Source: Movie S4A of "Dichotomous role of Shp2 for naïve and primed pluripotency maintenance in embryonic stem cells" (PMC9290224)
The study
The authors deplete or inhibit Shp2 (gene Ptpn11) in mouse embryonic stem cells and test what this does to self-renewal and signalling in naïve culture (LIF plus Mek1 and Gsk3β inhibitors, "LIF+2i") and primed culture (bFGF/Activin).

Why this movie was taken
It is the naïve-medium arm of a competition assay; a companion movie shows the same mixture in bFGF/Activin. OG2 cells carry an Oct4-driven GFP reporter that is on in the naïve state (green). Wild-type cells were also pre-labelled with CellTrace Far Red dye, shown red, so they carry red plus green; stable Shp2-knockdown (KD) cells carry GFP only. The two were mixed 1:1 and plated together. Single panel, fluorescence live imaging, labelled "WT+KD LIF+2i". One image per hour; the printed clock runs from 0 to 67 h. Scale bar 500 µm.

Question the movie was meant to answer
When wild-type and Shp2-knockdown cells share a dish in LIF+2i, how does each population fare over about three days?

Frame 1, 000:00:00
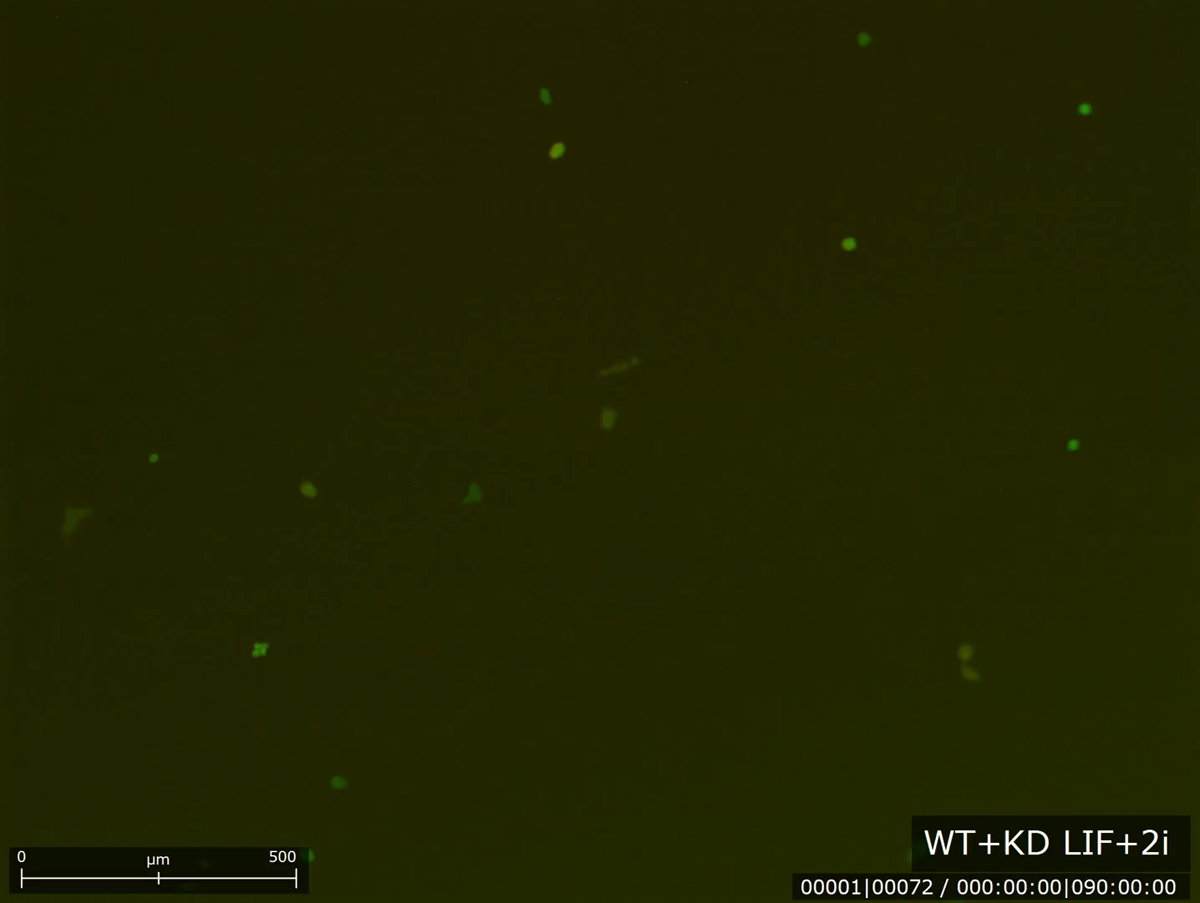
Mouse embryonic stem cells renew themselves here in naïve medium. LIF acts through gp130 and JAK to activate STAT3, the Mek1 inhibitor blocks the ERK signal that primes cells to leave naïve pluripotency, and Gsk3β inhibition stabilises β-catenin, relieving Tcf3 repression of pluripotency genes. Shp2 is known to carry gp130 signals into ERK, and Shp2-null embryonic stem cells show more STAT3 phosphorylation after LIF (PMC3924847). Because the Mek1 inhibitor already cuts the pathway downstream of Shp2, knockdown cells might be expected to hold their own in this medium; the mixed culture tests that.

The Oct4-GFP reporter reads naïve identity, while CellTrace marks wild-type origin. CellTrace binds cell proteins covalently and is roughly halved at each division, so late loss of dye in a wild-type colony would report proliferation, not loss of the cells.

At the start, the culture is sparse and has not yet formed colonies: fewer than twenty cells or small groups lie far apart, mostly rounded, probably recently attached. Both populations are present in similar numbers: about eight bodies carry CellTrace with GFP and about eight carry GFP with little or no CellTrace, though one tiny body is hard to assign. Most of the dim, elongated or angular cells carry CellTrace, but one angular cell is GFP-only, so spreading has begun in both.

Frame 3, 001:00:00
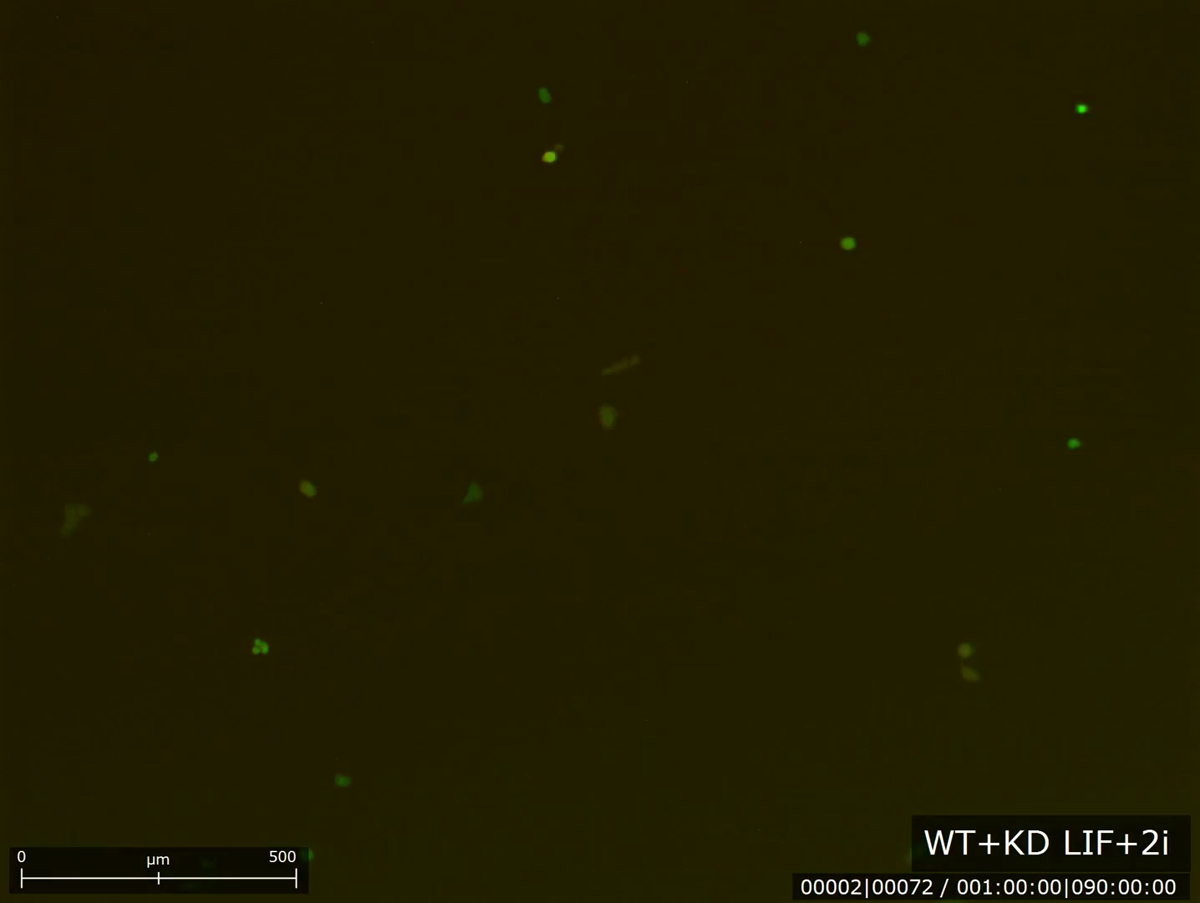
Most cells hold their place and shape over this first hour, with no clear division in either population. That is unsurprising, since mouse embryonic stem cells typically take about half a day or more per cycle, and it suggests that most are attached.

Two cells do change shape. A GFP-bright cell without obvious CellTrace contracts into a smaller, more intense spot; concentrating the same GFP in a compact body could explain this without new Oct4-promoter activity. It may be rounding for mitosis or shrinking as it dies, and later frames should separate these. A double-labelled, presumably wild-type cell goes from oval to round and shifts by roughly a cell diameter, with a small, faint body beside it. That body could be a retracting protrusion, a bleb or a neighbour, and it looks too small and dim for an equal daughter.

The small GFP-positive group also rearranges its lobes, so its cells are probably loosely joined or blebbing. Neither genotype yet shows an advantage.

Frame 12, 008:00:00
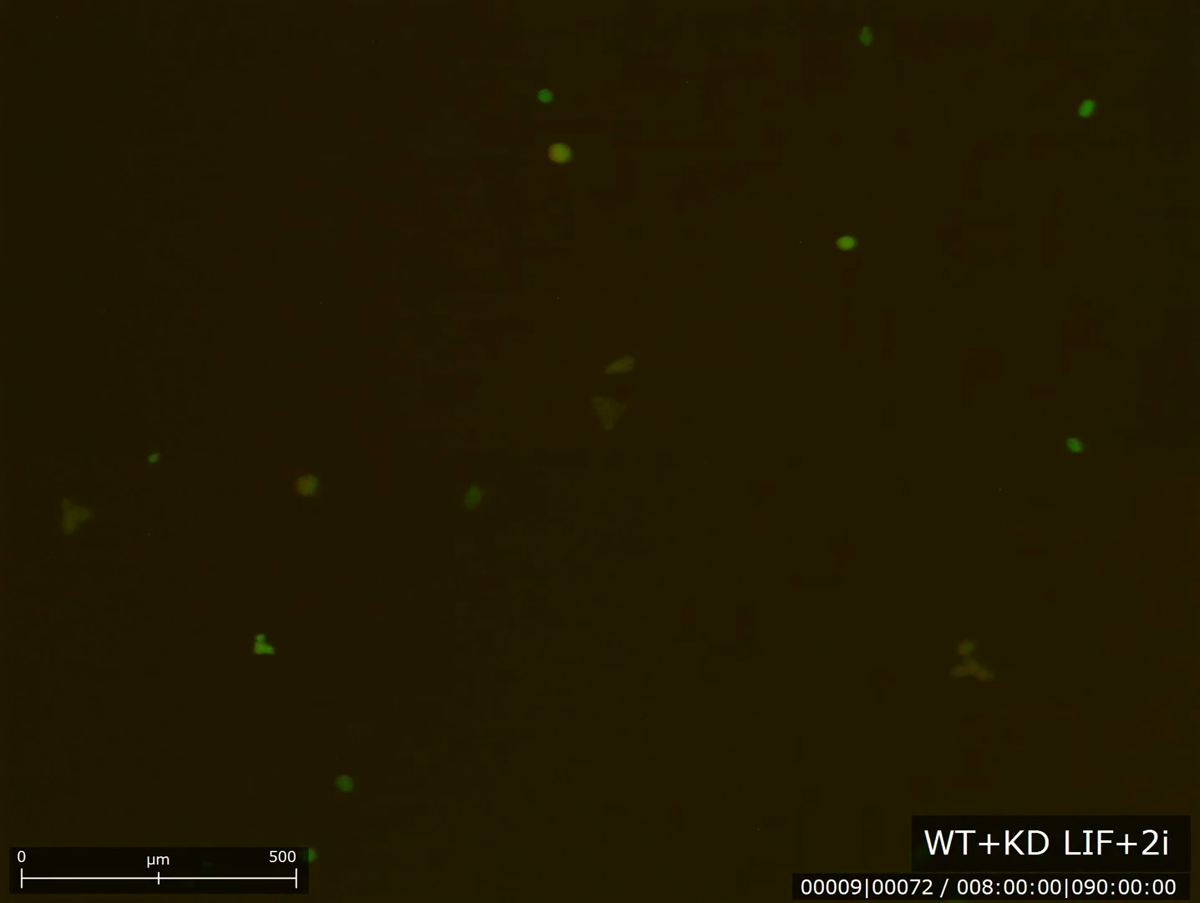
The attached cells are now growing and remodelling their shape, and one has probably divided. In the dim double-labelled group on the right, the lower element became a compact, brighter body beside a smaller dim one by 2 h; by 3 h two bodies had replaced the compact one, making three, and these then flattened into a three-armed patch that reaches the rounded cell above by 8 h. That sequence fits mitotic rounding, cytokinesis and respreading, with the third body probably a neighbour that had been hidden by overlap.

The GFP-bright cell that had contracted enlarges steadily into an oval while its peak signal falls, which argues against the shrinkage-and-death reading in my last note. It may have respread or become two tightly joined daughters, but no boundary is resolved. The presumed wild-type cell near the top also enlarges and stays rounded, so growth or the start of a compact, E-cadherin-bound colony is plausible.

Some dim cells flatten into broad, angular forms, suggesting strong substrate adhesion; weak Oct4-GFP makes their naïve identity uncertain. Cells from both presumed genotypes persist, so neither yet has an advantage.

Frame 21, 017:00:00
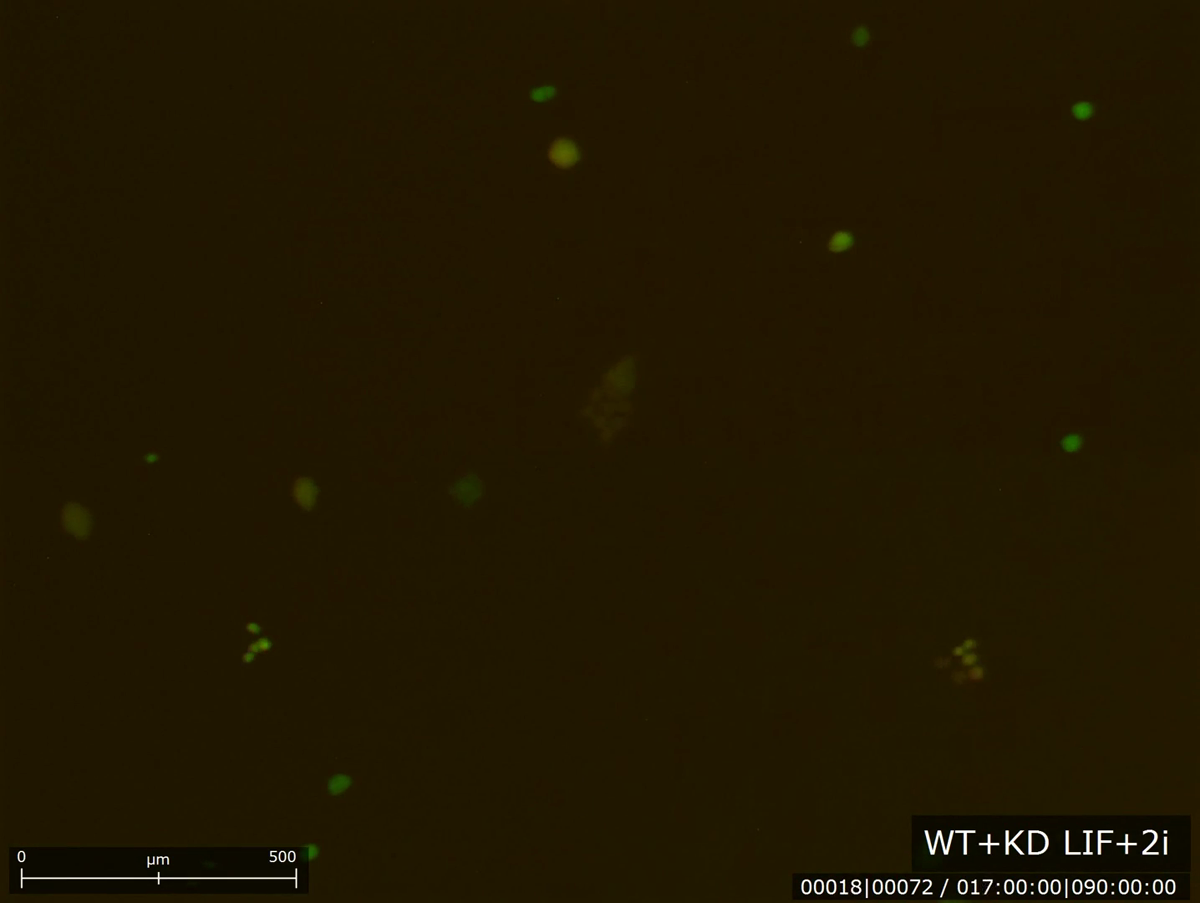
Cells of both presumed genotypes are now growing as compact colonies. The double-labelled wild-type body near the top widens from roughly 40 to 55 µm and stays round. At that size it is probably a small multicellular colony, so calling it a single cell earlier was likely wrong. Several GFP-only, presumably knockdown, bodies also enlarge, and its nearest neighbour becomes two-lobed, suggesting division.

Adhesion is being remodelled too. The angular wild-type patch at the left margin rounds into an oval, as cell-cell cohesion would produce, and the flattened central pair spreads until its members meet.

Two groups loosen instead. The GFP-bright cluster separates into about four bodies by 13 h. The forked patch first consolidates by 11 h, then between 15 and 17 h resolves into five or six brighter, rounded, roughly cell-sized bodies. Rounding with weakened contacts, before division or early in death, could explain this; respreading or loss would distinguish them. Neither population is clearly ahead.

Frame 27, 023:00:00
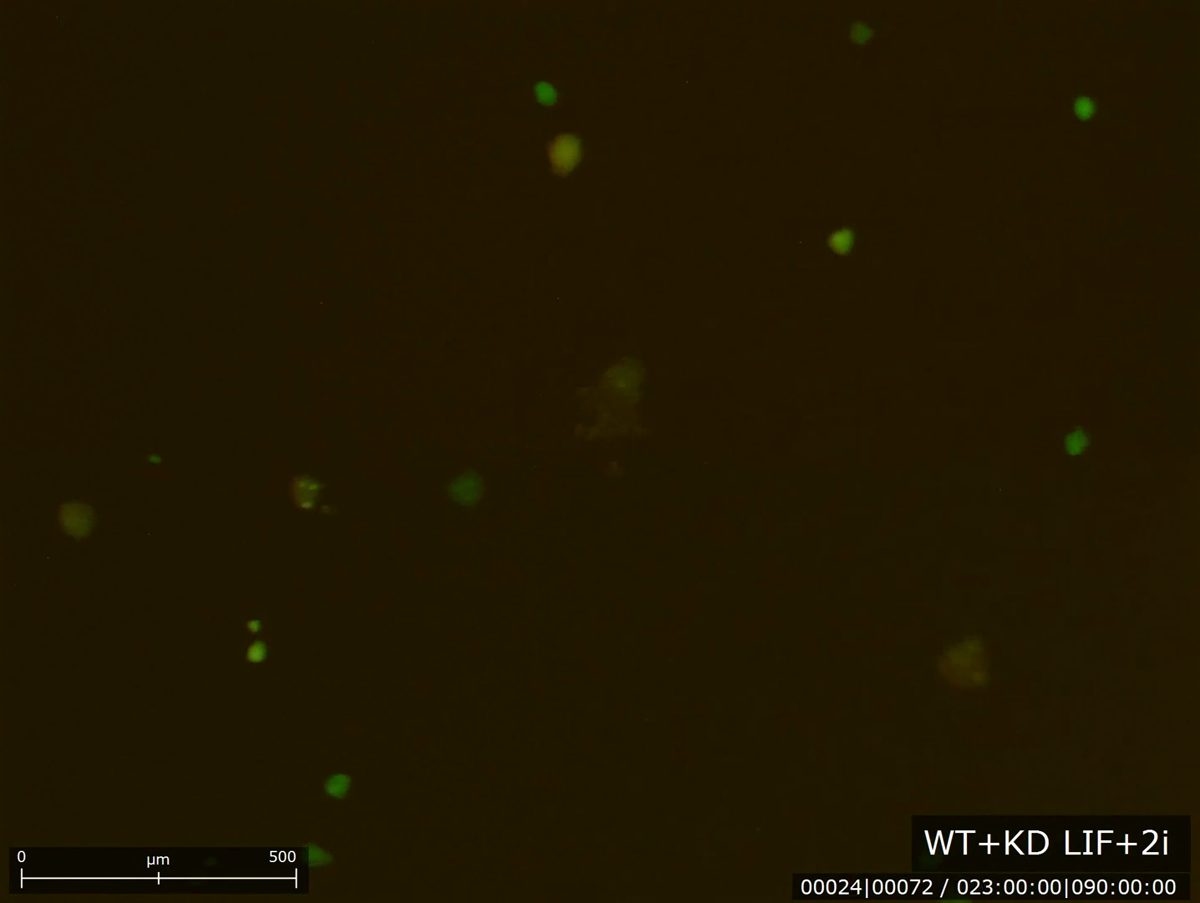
Colony cells are restoring contacts after rounding up, and the loosening in my last note was reversible. The presumed wild-type cluster of separate, bright bodies at 17 h has respread into one dim patch by 18 h and then tightens. This favours near-synchronous mitosis among related cells over death. Coming about 14 h after the suspected first division, it would fit an embryonic stem cell cycle, though I cannot count daughters. The GFP-bright cluster also draws together, leaving one larger body and a small separate one by about 21 h; cohesion is likely, but cell loss is not excluded.

Among presumed knockdown cells, the two-lobed neighbour of the top wild-type colony compacts into one rounded mass, as adherent daughters would. That wild-type colony lengthens to about 75 µm.

A left-hand wild-type group develops bright, compact spots from 21 h and a small outlying body by 23 h: mitotic rounding or early apoptosis. Both populations persist and grow, without a clear winner.

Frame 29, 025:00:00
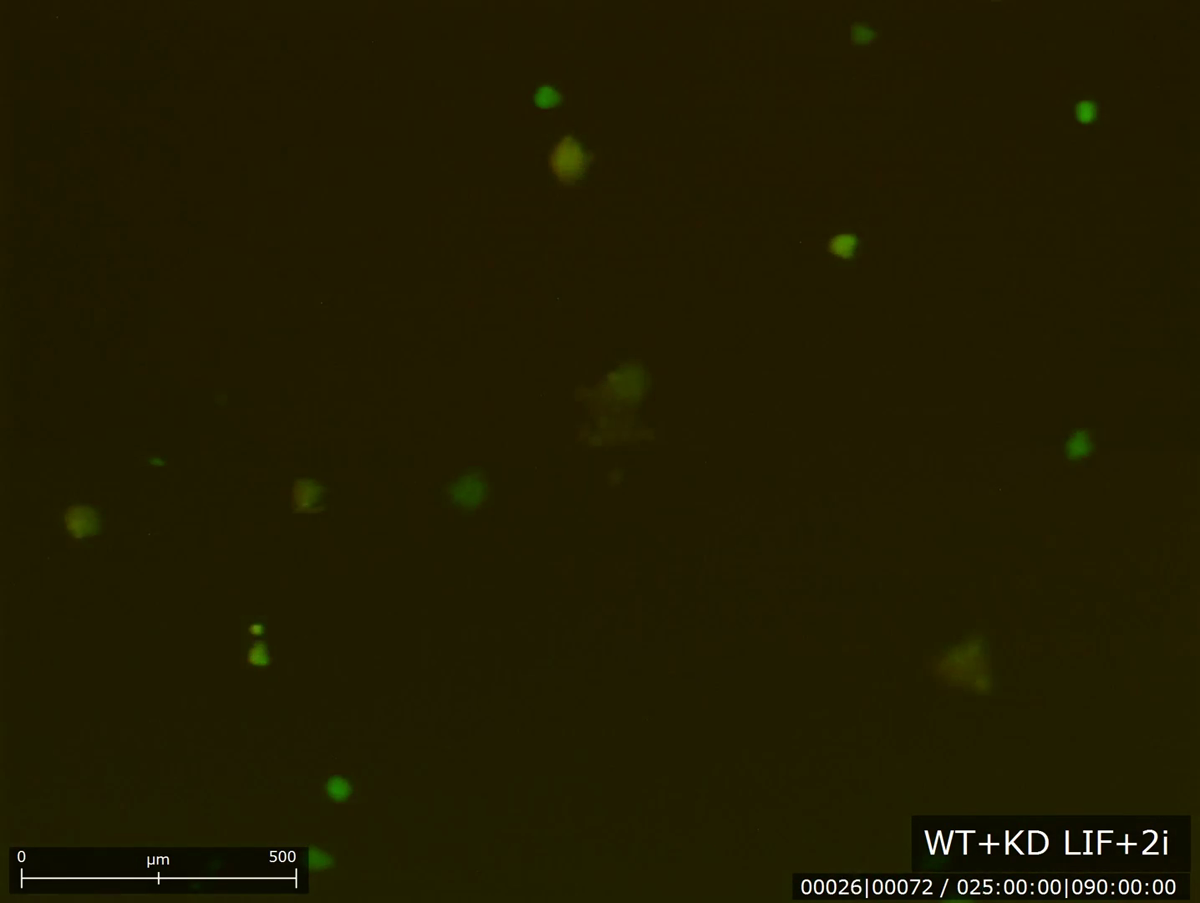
Wild-type cells in the left-hand group are re-forming contacts after rounding up. The bright, compact spots of 23 h are mostly gone by 24 h and by 25 h the group is a nearly even, cohesive patch, which favours mitotic rounding and respreading over the apoptosis I had considered. Its outlying body is no longer distinct, so it may have rejoined or been lost.

The GFP-bright cluster remodels just as quickly: its larger body briefly shows two bright foci at 24 h, then becomes one tapered mass, while the small body stays separate. That could be division with tight daughter adhesion, or blebbing.

Adhesion still varies between colonies. The right-hand wild-type patch pulls into a sharper triangle, suggesting traction at its corners, while presumed knockdown colonies stay compact and keep their GFP. The background tint shifts too, so apparent CellTrace loss cannot yet be read as dilution by division. Neither population gains a clear lead.

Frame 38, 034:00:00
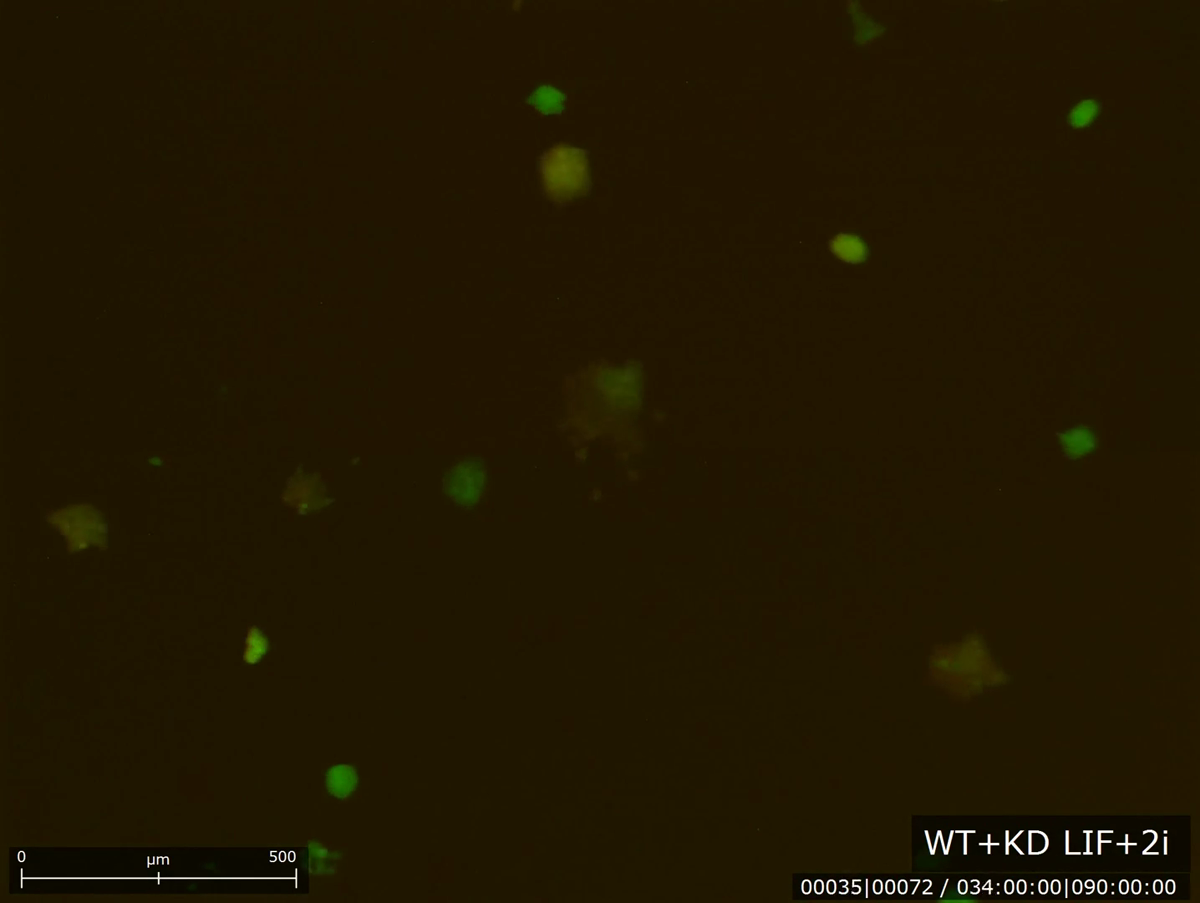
Wild-type cells in the right-hand patch have probably passed through another cluster of divisions. Bright foci appear by 28 h, the patch breaks into several compact, bright bodies at 31 h, and by 33 h they have respread into a broader, cohesive patch. If this is the lineage that rounded up at 17 h, the 14 h gap matches its previous interval and supports a regular, partly synchronous cycle, though daughters cannot be counted. The small wild-type group left of centre shows a similar bright focus at 27–29 h, then flattens.

Proliferation continues at a similar pace in both populations. The top wild-type colony widens from about 70 to 90 µm; presumed knockdown colonies start smaller and remain compact, but their total Oct4-GFP rises about 1.5–1.8-fold over these 9 h, against 1.6–1.8-fold in the three cohesive wild-type colonies. The separate body beside the GFP-bright cluster rejoins by 29 h, so lasting detachment now looks wrong.

In the central group, dim cells spread around a compact GFP-positive core, with transient small foci that could be mitotic rounding or debris. Neither population is being eliminated.

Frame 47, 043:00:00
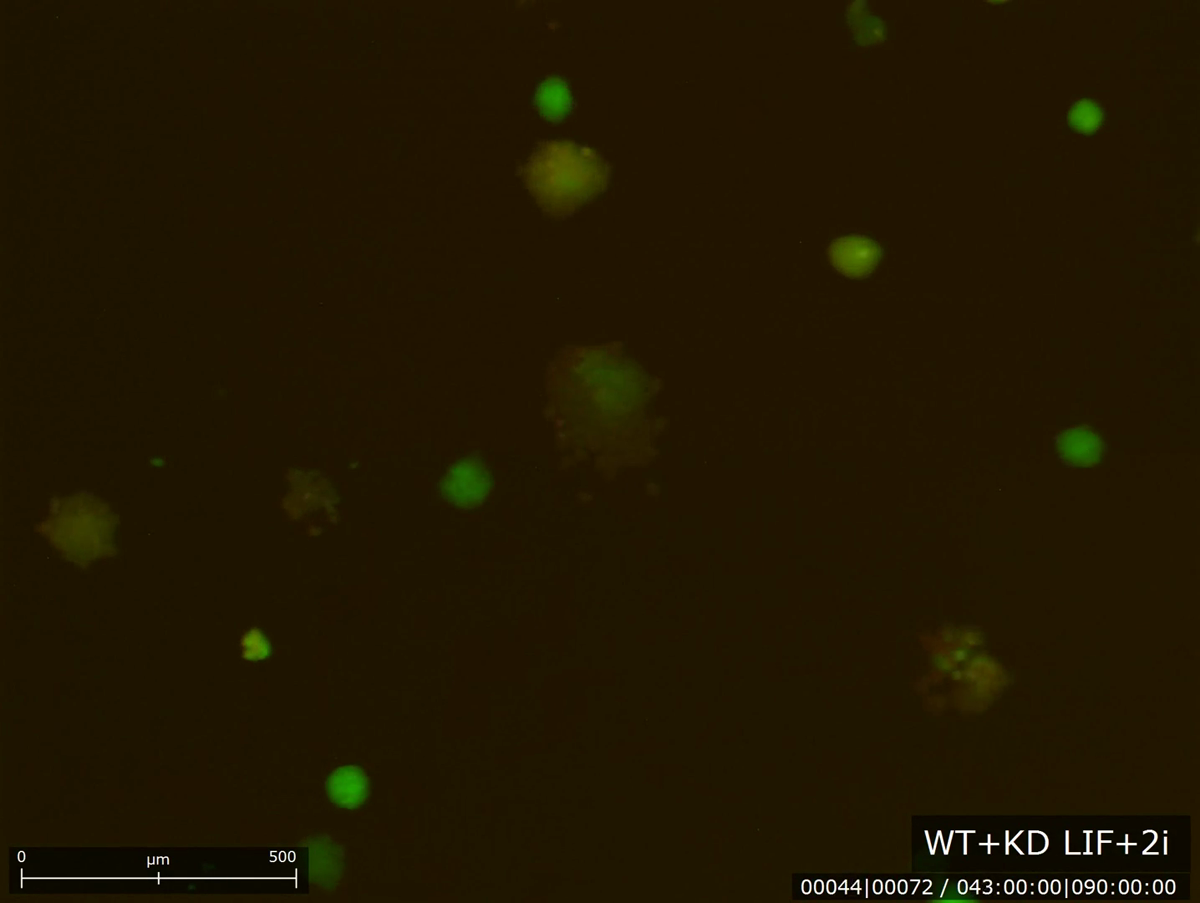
Colonies of both presumed genotypes are expanding while cohesion rounds many of them, as expected for naïve cells in LIF+2i, where strong E-cadherin contacts hold colonies together. The top wild-type colony grows from about 90 to 150 µm across. Several presumed knockdown colonies grow from roughly 60–65 to 80–85 µm, keep strong Oct4-GFP and smooth their angular edges into domes. Larger wild-type colonies roughly double their footprint in these 9 h and knockdown colonies gain only about 1.4–1.7-fold, yet total Oct4-GFP about doubles in most colonies of either kind. Knockdown colonies therefore seem to pile up rather than grow more slowly, and Shp2 depletion does not stop growth here, probably because the Mek1 inhibitor already blocks ERK signalling below it.

The right-hand wild-type patch also grows, its footprint increasing about 1.7-fold while a few bright, compact bodies appear from 38 h, each lasting about an hour and in changing places. Asynchronous mitotic rounding fits this better than breakdown, though small gaps open at its edge by 43 h and some death is possible. A GFP-poor, CellTrace-bearing area emerges inside it.

Other wild-type groups lag: the small one left of centre becomes dim and gappy, and the GFP-bright cluster barely grows, so fate varies between colonies, not only by genotype.

